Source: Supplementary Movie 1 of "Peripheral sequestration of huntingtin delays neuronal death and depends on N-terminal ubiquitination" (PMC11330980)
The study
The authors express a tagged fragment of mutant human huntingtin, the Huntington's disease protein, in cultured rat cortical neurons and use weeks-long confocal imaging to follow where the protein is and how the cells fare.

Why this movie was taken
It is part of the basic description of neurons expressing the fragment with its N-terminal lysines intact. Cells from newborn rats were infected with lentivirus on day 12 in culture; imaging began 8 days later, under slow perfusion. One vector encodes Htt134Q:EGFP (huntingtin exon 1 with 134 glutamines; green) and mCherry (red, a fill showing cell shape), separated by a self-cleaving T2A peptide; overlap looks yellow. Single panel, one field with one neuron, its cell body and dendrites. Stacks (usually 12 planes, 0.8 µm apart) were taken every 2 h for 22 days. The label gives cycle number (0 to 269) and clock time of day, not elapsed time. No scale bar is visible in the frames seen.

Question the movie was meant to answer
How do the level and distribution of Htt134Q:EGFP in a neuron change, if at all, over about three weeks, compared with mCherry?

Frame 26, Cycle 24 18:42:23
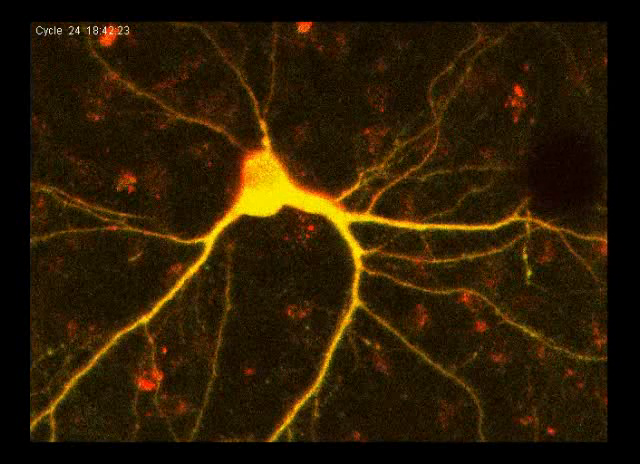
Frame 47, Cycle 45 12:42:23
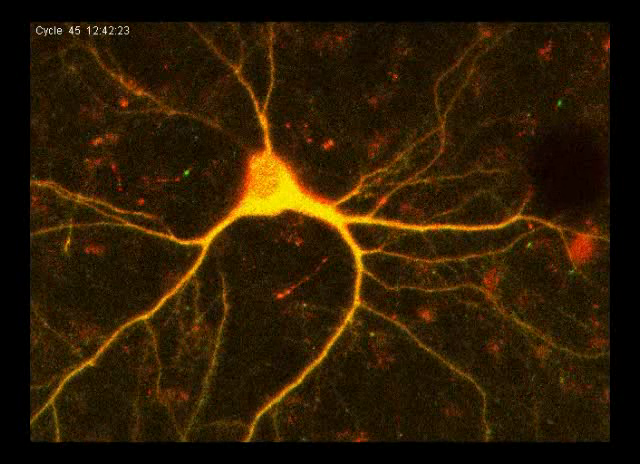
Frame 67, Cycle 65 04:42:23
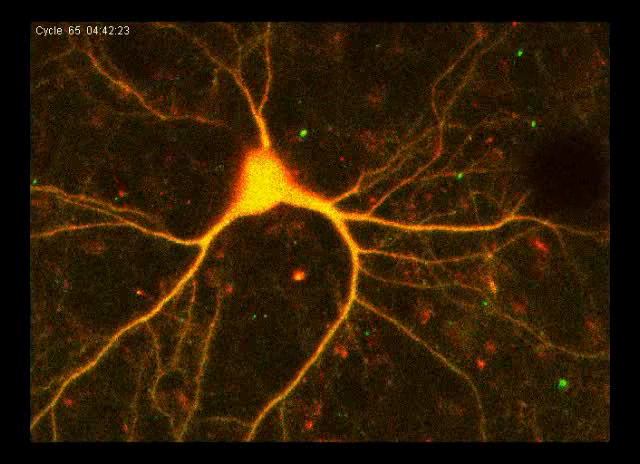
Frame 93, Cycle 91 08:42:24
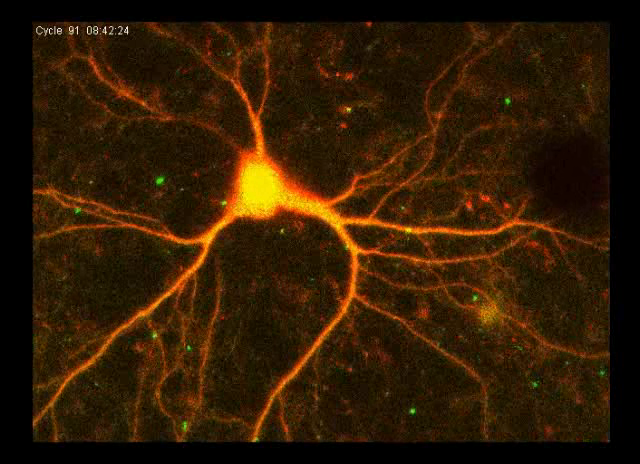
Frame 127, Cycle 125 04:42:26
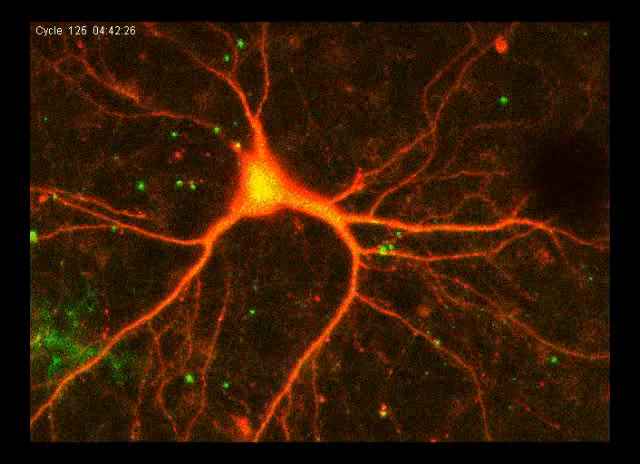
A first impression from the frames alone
The fragment reverses its compartment preference: the probable nucleus fills while cytoplasm and dendrites are already losing fragment. Frames: a nucleus-sized region is EGFP-poor at cycle 0. It fills around cycles 54-62, becomes a smooth round EGFP-rich zone by cycle 70, and stays saturated to about cycle 120 while the surrounding cytoplasm fades. No compact inclusion forms there. Knowledge: the N17 segment promotes nuclear export, and polyglutamine expansion is reported to weaken the TPR interaction. Inference: export may fail with time, cytoplasmic clearance may outpace nuclear clearance, or small oligomers may be trapped in the nucleus. If cytoplasmic clearance is induced first, the nucleus would be the last reservoir.

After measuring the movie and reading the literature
Huntingtin fragment signal shifts into the nucleus
In one rat neuron filmed for three weeks, the glow of a tagged mutant huntingtin fragment was at first weaker at the nucleus than around it, then became stronger there while the rest of the cell was dimming, and later faded from the nucleus too without forming a visible clump.

At the start of this recording the neuron carries the mutant huntingtin fragment in its cytoplasm and dendrites, with a nucleus-sized disc that is visibly dimmer. The question is whether that disc later becomes the richest place in the cell. In the one neuron that can be assessed, it does.

The green signal there is 0.60-0.79 of the soma rim until about frame 54. It rises from about frame 47, passes the rim at frame 62 and reaches the display ceiling by about frame 70. Rim and dendrites peaked around frames 13-30 and decline. Once the nucleus is off the ceiling the ratio is still 2.1 to 2.4. By frame 181 the site is near background, and no clump is seen.

The tests that would settle this cannot be run: there is no nuclear marker, no single slices, no unclipped red fill and no second usable neuron. Several measurements cut against a simple reading. The soma outline grows by a fifth and softens during the switch; the nuclear region also swung by 30% in the first days; and the late profile is bell-shaped. A change of depth may therefore contribute. It is unlikely to be the whole story, because the same cell earlier showed the opposite pattern, overlying cytoplasm should lift a projection only to about the cytoplasmic level, and unclipped soma edges lose green relative to red together with the dendrites.

The reversal is confirmed as an image fact; nuclear enrichment is its likely cause. The first reader's mechanisms are untested. Faster cytoplasmic clearance alone fails, because the nuclear signal rises in absolute terms. Slower nuclear clearance is not supported: from frame 121 to 151 the nucleus keeps 46% of its signal, against 40-70% elsewhere. A released EGFP-bearing piece remains possible.

Fig 1C shows this neuron, with the change partly visible under saturated contrast, but the text calls the initial distribution quite uniform and Fig 2A plots only a cytosolic trace. The lysine-mutant Fig 6D shows one nucleus approaching equality, while Fig 9B shows one staying dark for 72 h. Movie 2 cannot test it and, taken at face value, does not support it.

N17-dependent nuclear exclusion and nuclear inclusions of exon 1 are known. What remains new is one cell's record of diffuse filling and later fading. The authors' unsaturated stacks from 24 fields, read slice by slice, would decide depth and frequency.

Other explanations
1. Thickness, focus or shape change, with the soma rounding and leaving the stack. For: outline +20% during the switch, softer edges, bell-shaped late profile, early swing, clipped red. Against: darker nucleus in the same cell in frames 1-50; roughly fourfold swing of the ratio; rim and dendrites falling. About 20% as the main cause; it may add to the ratio in any case.

2. Display clipping. Green is at its ceiling f67-f110, but the reversal is also present in unclipped frames f121-f151. About 3%.

3. The nucleus moves sideways or the zone is a cytoplasmic pool. Filling occurs in place. About 5%.

4. Bleaching or falling expression. It cannot raise one site while others fall. Below 2%.

5. Within the 'real' outcome: a released EGFP-bearing piece, or imperfect T2A separation (conceded by the paper), enters the nucleus rather than intact fragment. About a quarter of that outcome; nothing in the movie excludes it. A ratio near 1.9 is high for simple diffusion, but thickness could add to it.

6. Pre-death change. Unlikely: the neuron is still present at frame 271.

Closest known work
Nearest, passages opened: PMC4673728, zebrafish exon 1-GFP. Unexpanded exon 1 is largely excluded from the nucleus; expanded exon 1 with N17 gives mostly neuropil aggregates and only occasional weak diffuse nuclear signal; deleting N17 gives strong nuclear accumulation. Same: exon 1, neurons, localization depends on N17. Different: here N17 is intact and the shift occurs within one living cell.

PMC8589980, passages opened: lentiviral exon 1 72Q, with and without GFP, in primary cortical neurons gives nuclear puncta or inclusions in almost all neurons by days 3-7. Same: nuclear huntingtin in the same cell type. Different: compact, fixed time points, no clearance.

Not opened, titles/openings only: PMC11753208 (N17 review), PMC3781050, PMC3436885. Age-dependent diffuse nuclear mutant huntingtin in knock-in mice is recalled, not tested.

Left as new: one cell's time course, nucleus poorer, then richer during cytoplasmic decline, then faded without an inclusion. Not found in 8 searches of open titles and abstracts, which is not proof of absence.

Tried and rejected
Fixed ROIs on thin dendrites drifted off target; replaced by brightest-red ridge regions. Green/red inside the nucleus rejected because red is clipped. Ratios after about f157 rejected: microglial overlap and near-background signal. Splicing or repeats checked and rejected as the cause. Movie 2 as a replicate rejected as untestable. My own earlier claim that the nucleus empties two to three days last is withdrawn: it rested on half-times from a clipped peak, and the unclipped decay does not support it.

